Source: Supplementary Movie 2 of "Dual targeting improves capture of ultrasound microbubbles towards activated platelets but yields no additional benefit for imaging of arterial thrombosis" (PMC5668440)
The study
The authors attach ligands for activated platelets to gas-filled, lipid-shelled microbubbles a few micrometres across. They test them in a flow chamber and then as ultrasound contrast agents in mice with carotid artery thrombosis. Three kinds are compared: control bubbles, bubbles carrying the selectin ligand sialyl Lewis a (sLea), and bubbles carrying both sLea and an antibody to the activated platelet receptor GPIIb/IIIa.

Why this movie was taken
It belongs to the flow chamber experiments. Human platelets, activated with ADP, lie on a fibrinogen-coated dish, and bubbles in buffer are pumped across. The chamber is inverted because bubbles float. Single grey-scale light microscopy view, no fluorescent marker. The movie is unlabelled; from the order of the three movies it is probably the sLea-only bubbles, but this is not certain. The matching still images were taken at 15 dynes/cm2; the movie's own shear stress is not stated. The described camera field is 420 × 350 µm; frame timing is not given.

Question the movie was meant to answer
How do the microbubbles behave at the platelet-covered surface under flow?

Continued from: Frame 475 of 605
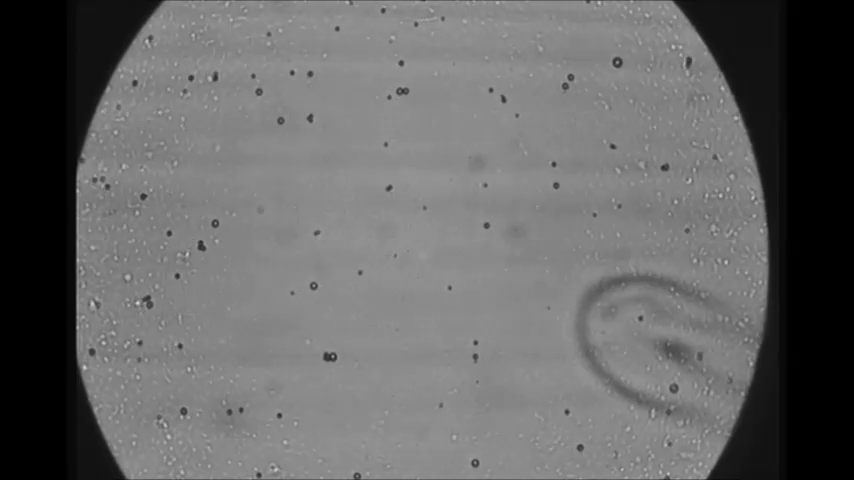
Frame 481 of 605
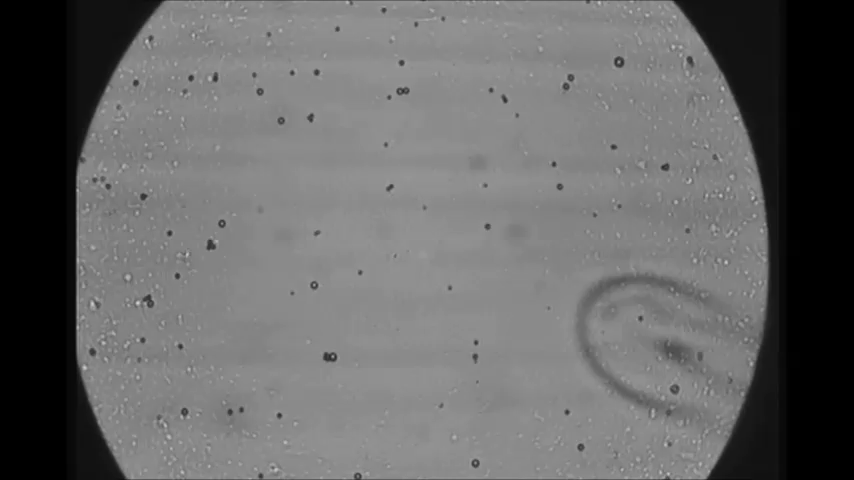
Bonds on neighbouring bubbles fail at different moments even over this short interval. The upstream clump jumps at the start, blurring in a single frame as it moves, then holds for the rest. It advances about the width of one of its larger bubbles, and its outline changes from two lobes to three, so it probably turned over or around a contact before new bonds caught it. The ring beside it stays put during that jump, then makes its own step of almost one diameter near the end. A small single closer to the top does neither, creeping throughout by about its own diameter.

A ring farther downstream shifts about half a diameter at the same late moment as the first ring, so a brief flow rise may have contributed. The clump, the largest ring, the ring-and-clump aggregate and most small bubbles hold or barely move then, so local adhesion probably sets who slips. I see no clear arrival or loss.

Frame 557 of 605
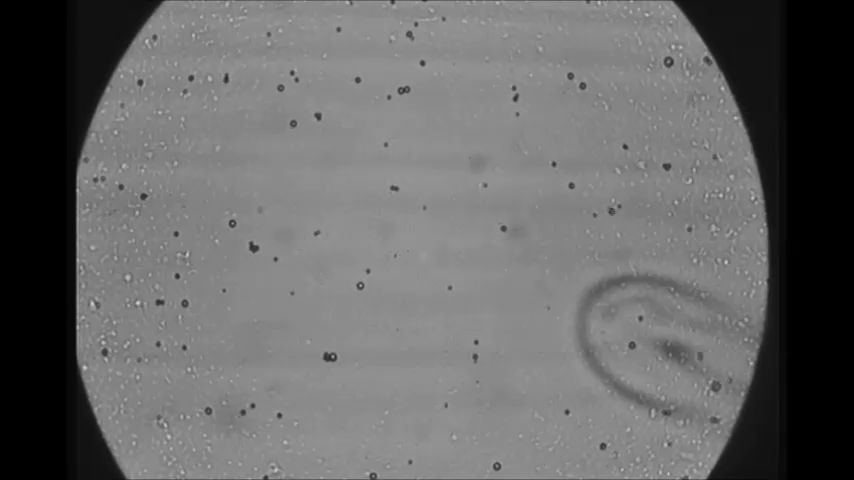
The bond turnover now sorts touching bubbles apart. Low on the upstream side, a ring lying against a small clump holds at first, then slips free and travels roughly four diameters, while the remaining pair advances less and turns in line with the flow. Their contact was therefore weak or only chance crowding, unlike the ring-and-clump aggregate, which stays together and anchored.

The higher upstream clump tumbles past its neighbouring ring, changing outline and covering about five ring diameters against the ring's little more than one. A mid-field ring travels similarly far to the clump, and its fastest steps and late stall largely match the clump's, so modest flow changes may pace both. The neighbouring ring's slow creep still points to differing adhesion, though the clump's size also adds drag.

A small single jumps early, then nearly stops, probably as bonds re-form. Two rings newly arrive downstream and creep, whereas one tiny newcomer upstream arrests immediately. A late arrival just ahead of the clump has not moved since it appeared, so it was probably captured on contact.

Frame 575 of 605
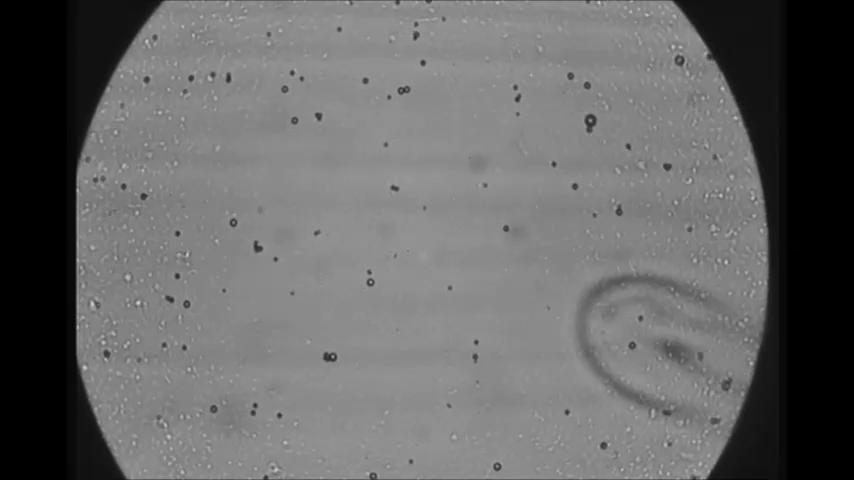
Load-bearing bonds give way bubble by bubble, and the clearest case is the large ring near the upper downstream edge. It sits still for about half the interval, jumps most of a diameter, then slows, as if new contacts catch it. Another large ring low on that side steps late and the mid-field ring also speeds up, so a small flow rise may have helped. A ring farther upstream slips early and is nearly held by then, and its neighbour never moves, so local adhesion still matters.

Among the platelets, a ring creeps up to a small fixed bubble and nearly stops beside it. That bubble may act as an obstacle, or the ring may have gained bonds there. On the upstream side, a pair turns as it advances, while the ring ahead barely shifts.

One small newcomer upstream is held after a late arrival. A large ring with a companion appears only at the end and may be passing. The newcomer ahead of the upstream clump still holds its place.

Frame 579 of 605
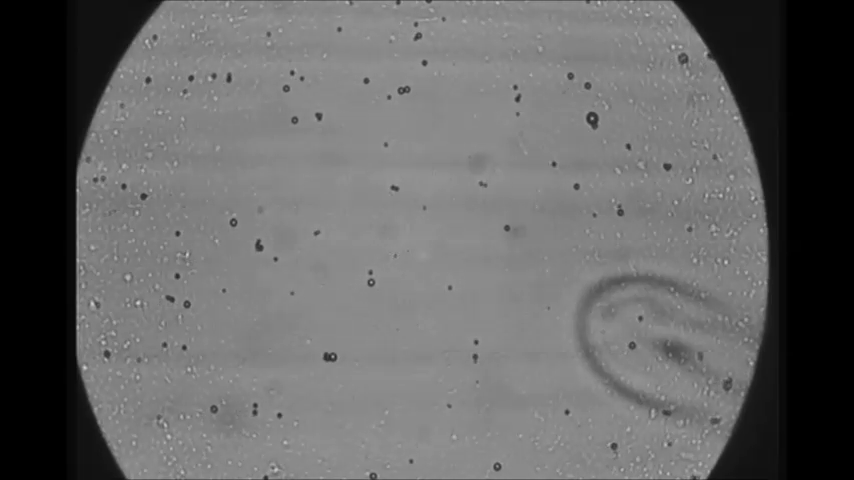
Most bubbles stay held over these few frames while shear picks off the weaker attachments. The clearest slip is a large ring low on the downstream side, which advances about one and a half diameters in successive steps. A similar-sized ring upstream of it does not move, so local bonding probably differs between them.

A very small bubble now lies just upstream of a fixed mid-field single. It appears within one frame and then stays beside it. It was probably captured on contact, either by a platelet below or after running into the held bubble; the frames cannot separate these.

The largest ring with a small companion, probably the late arrival I thought might be passing, is still here and hardly advances, so it is held, at least briefly. Its companion swings slightly downstream around it, as expected if drag turns the pair about a bonded contact. A small pair near the top also turns, while the ring-and-clump aggregate remains anchored.

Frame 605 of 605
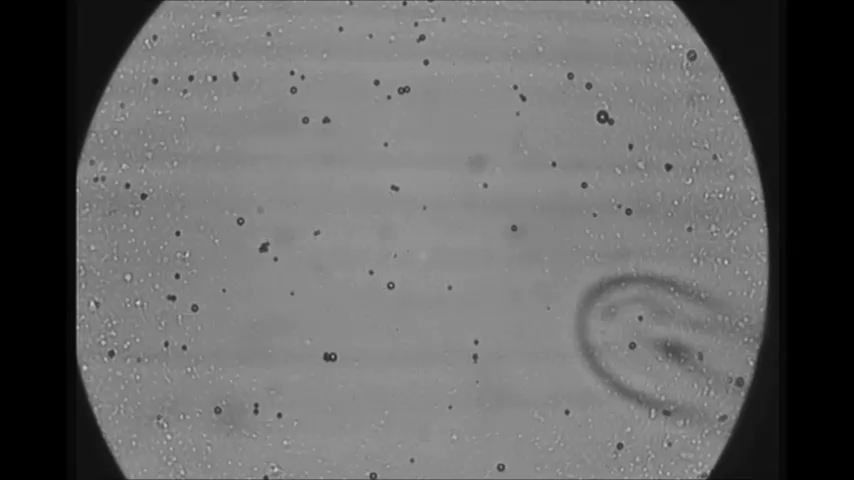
The platelet surface ends the movie still holding nearly all its bubbles, but few of the larger ones are arrested. An upstream ring slips early, blurring by more than one diameter, then barely moves, whereas the small clump just ahead holds at first and turns forward later. That order fits local bonds failing separately. The largest ring and two neighbours step over a similar early period, so a slight flow rise may also contribute. As it steps, the largest ring's companion swings from its flank to lead downstream and stays there, as expected if drag aligns the pair around a bonded contact.

Among the platelets, the ring that paused beside a small fixed bubble now passes it, so my suggested obstacle was at most temporary. A mid-field pair closes into one dark body, probably tipping end over end, though one bubble could have detached.

The ring-and-clump aggregate and many small singles remain fixed. This mixture of slipping, turning and arrest suits sLea–P-selectin bonding, but without the control bubbles the movie cannot identify the receptor.

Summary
ADP-activated platelets expose P-selectin and active GPIIb/IIIa. Gas bubbles float up against them while flow drags the bubbles along, so each bubble's behaviour depends on how its bonds stand up to shear. About 25 bubbles or clusters lay on the surface at frame 3 and about 85 at frame 605, more than a threefold rise, because arrivals far outpaced the very few losses.

Many larger bubbles slipped, paused and jumped throughout. The largest early ring moved about fifteen diameters by frame 297. Its small companion appeared in front and behind in turn, and returned to the front near frames 53, 123, 169, 240 and 301, about one ring circumference apart each time, so this bubble rolled with little slip. Neighbours often stepped at different times (frames 41–59, 399–481), pointing to local bond failure, although small flow changes probably contributed. Pairs swivelled around contacts, and the ring-and-clump aggregate appeared to tumble (frames 137–265) before becoming anchored from about frame 297 to the end. Several small bubbles never moved. Newcomers were often held almost at once (frames 59, 261, 579). The platelets that could be resolved stayed in place, without visible detachment or spreading.

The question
At this surface the microbubbles are captured and accumulate, then either stay fixed or move slowly by rolling, turning, slipping and re-catching. Accumulation is clear from frames 3, 213, 297, 475 and 605. Stop-and-go motion is clear in frames 41–59 and 399–481, and lasting arrest in small singles present from frame 3 to 605.

The movie therefore answers the descriptive question clearly, but its cause only partly. Rolling by short-lived sLea–P-selectin bonds fits; in leukocytes, selectin bonds at the rear break as new ones form underneath (PMC4474963). The bubble type is only probable, however. In Supplementary Movie 1, probably the control, most bubbles stream past as streaks and none accumulate overall. In Movie 3, probably the dual-targeted bubbles, bubbles also accumulate, but the typical held bubble drifts about a third as far per frame. That ordering fits ligand-dependent capture and firmer arrest with GPIIb/IIIa binding, if flow and frame rate were the same. One movie of each cannot establish specificity or shear resistance. Rolling is shown for one marked bubble and only inferred for unmarked ones.

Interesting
First, a gas bubble with no cell machinery appears to roll like a leukocyte, one turn per circumference. I am fairly confident, because the spacing recurs over about 150 frames of slow and fast motion alike and then again to frame 319. Marked bubbles of several sizes would test whether all do so.

Second, the aggregate changed from tumbling to lasting arrest near frame 297. Bonds may have accumulated, or it may have reached a receptor-rich patch. I am sure of the arrest, unsure of the cause. P-selectin imaging with stepped shear could separate these. Likewise, several small bubbles stayed fixed while larger ones slipped. Drag rising with size probably explains much of this, but some large rings also held, so bond number or ligand density may matter.

Third, bubbles held mid-field, where platelets are scarcely resolved, and some newcomers stopped beside fixed bubbles (frame 579). They may bind unseen platelets, the fibrinogen coat or other bubbles, or be sheltered by a neighbour. Confidence is low, because lighting and compression may hide platelets. Fluorescent platelets, a platelet-free fibrinogen dish and P-selectin blockade would distinguish these.

